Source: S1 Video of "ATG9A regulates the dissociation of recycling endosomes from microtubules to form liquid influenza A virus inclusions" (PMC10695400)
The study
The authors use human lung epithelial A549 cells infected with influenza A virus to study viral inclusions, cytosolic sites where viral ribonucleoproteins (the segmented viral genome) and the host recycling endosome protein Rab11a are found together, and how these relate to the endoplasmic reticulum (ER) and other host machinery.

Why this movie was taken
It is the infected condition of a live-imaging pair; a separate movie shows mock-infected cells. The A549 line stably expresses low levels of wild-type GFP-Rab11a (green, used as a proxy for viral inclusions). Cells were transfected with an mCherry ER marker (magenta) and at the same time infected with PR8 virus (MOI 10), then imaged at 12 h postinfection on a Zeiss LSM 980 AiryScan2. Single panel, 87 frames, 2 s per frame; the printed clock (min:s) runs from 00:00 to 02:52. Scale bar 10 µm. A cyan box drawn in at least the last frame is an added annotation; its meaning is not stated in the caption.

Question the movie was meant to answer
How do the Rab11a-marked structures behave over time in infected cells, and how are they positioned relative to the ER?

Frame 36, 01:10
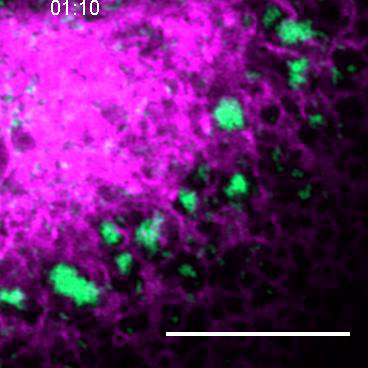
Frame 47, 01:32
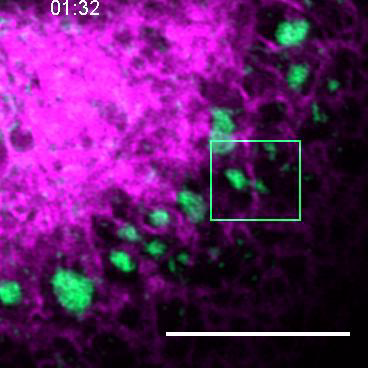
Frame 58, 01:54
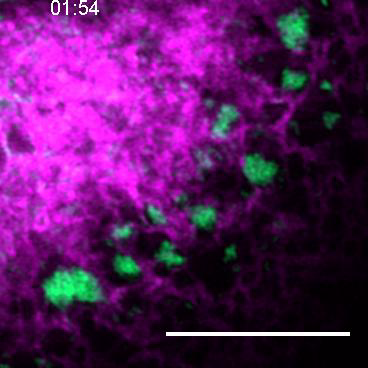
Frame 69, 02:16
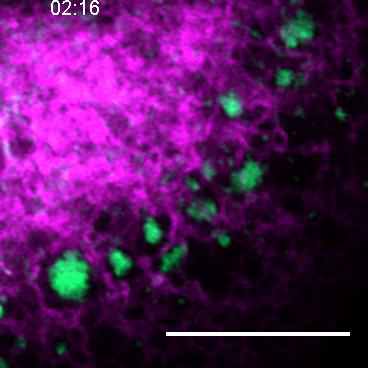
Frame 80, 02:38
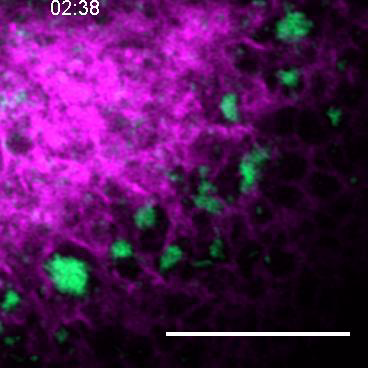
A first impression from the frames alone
The fused body stays elongated for more than 10 s, then rounds within a few seconds. Seen: after merging by about 01:50 the body is rectangular or ragged and about 3 µm long through 02:06, then nearly circular by 02:12. A small pair elsewhere rounds in about 4 s. Known: a simple viscous drop relaxes smoothly, on a time set by its size and the ratio of viscosity to surface tension. Inference: a plateau followed by quick rounding does not fit passive relaxation. It suggests a load (motors, ER tether, cage) that was released, or a yield-type material. Rotation of a flattened body out of the plane is an alternative.

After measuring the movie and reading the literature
Merged flu inclusion stays oblong, then rounds
In one filmed merger, the largest influenza inclusion stayed oblong for about 14 seconds and then became round over about 8 to 10 seconds, in a cell where 8 of 12 tracked inclusions also briefly stretched and re-rounded with no change in area, so what held it oblong is unknown.

In infected cells, influenza genome complexes and Rab11a vesicles gather into soft inclusions that fuse, divide and round up. The first reader saw the largest one wait before rounding after a merger, and read this as a released load or a yield-type material.

No test of cause is possible with this movie: microtubules are unlabelled, there is one plane, and one such event. The only proxy I could run, size-matched inclusions with and without nocodazole in S15 and S17, shows no loss of edge movement (0.052 vs 0.048 and 0.075 vs 0.065 um per 2 s), which counts against a motor explanation, though it compares one cell each.

The wait itself is seen. A further lobe joins at frames 53-55. Aspect ratio then stays at 1.6-1.9 for about 14 s and falls to 1.1 by frame 68, over 8-10 s and starting by 02:04, earlier and slower than stated. A plateau-then-drop beats an exponential; correlated noise imitates it in 0.2-3.5% of simulations. Both axes change at nearly constant area, unlike simple tilt.

How special is it? In the same cell, 8 of 12 tracked bodies make 21 area-conserved stretch-and-round excursions (two viewed), so the shapes are rarely quiet and passive relaxation is a poor baseline. Yet only 5 of 21 last 12 s or more, and the only longer one, in the target body itself, may involve a lobe returning to focus. The excursions therefore do not fully account for the hold. Automatic merger calls (16, with duplicates) give a median of 10 s to near-round; the target took 26 s and two calls on another body took 28 and 40 s. Slow rounding is thus not unique, and a large drop should in any case relax more slowly.

ER signal beside the right-hand end falls as the body rounds, and a tip points that way just before. Retraction of the end alone would give the same fall.

The paper's figure for this movie crops a different, smaller pair. Figs 3, 6 and S7 measure static shape and motion. The same group already timed rounding after fusion at 5.8 s and linked irregular shape to microtubules and ER. What is left as new is one slower, late-rounding example in a larger inclusion, with its cause open. Fast 3D imaging of many mergers with microtubules and ER labelled would decide it.

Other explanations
1. Passive relaxation of a large drop plus shape noise (about 25%). For: 5.8 +/- 1.94 s for published inclusions; Newtonian fusion time grows with radius, and this body is large (3.5-4 um2); the slowest mergers here are 26-40 s; one event. Against: sigmoid preferred; 0.2-3.5% of noise simulations match.
2. Tilt or a lobe leaving focus (about 15%). For: single plane; the frame 33-35 area change. Against: in frames 62-68 major axis 2.98 -> 2.21 um while minor 1.65 -> 2.02 um, area down about 7%, unlike a tilting rod or turning disc. A triaxial body is not excluded.
3. Yield-type or gel-like material (about 10%). For: the three largest S17 bodies (4-6 um2) stay lobed, AR sd 0.10-0.22, edge shift of the >2 um2 class 0.071 um per 2 s (n = 4) versus 0.108 in S1 (n = 3); Fig 6E siNT nocodazole inset also shows a lobed body. Against: S1 bodies reshape within seconds; S17 has another label, microscope and time, and S15 has no body that large.
4. A specific tip tether or ER cage as sole cause (about 5%).

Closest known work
Nearest: PMC10154025 (opened, passages). Same virus and cell line, AR after fusion falls 2 -> 1 in 5.8 +/- 1.94 s; hardened inclusions hold AR. Left as new: one slower event with a hold before rounding, in a much larger inclusion of GFP-Rab11a cells.
PMC6456594 (opened, passages): inclusions deform, fuse, divide, regain round shape; nocodazole greatly reduces fusion/fission. No AR kinetics seen.
PMC10607852 (opened, passages): irregular shape attributed to microtubules, ER, fusion/fission; nocodazole lowers AR 1.42 -> 1.26.
PMC8514506 (opened, passages): viscoelastic fusion of droplets in vitro.
PMC10191439 (opened, passages): stress granules with nonspherical base shape.

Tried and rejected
Exponential and linear fits (worse). Global focus or bleaching step. Simple rod tilt or disc turn. My first-draft claim that this is just one episode of ongoing deformation: narrowed, because only 5 of 21 excursions last >=12 s and the sole long one has a focus problem. Microtubule forces from S15 versus S17: not supported. Nocodazole freezing shape: seen only in the largest S17 bodies, no size-matched control. Literature searches for delayed or arrested rounding in virus inclusions: no match found.

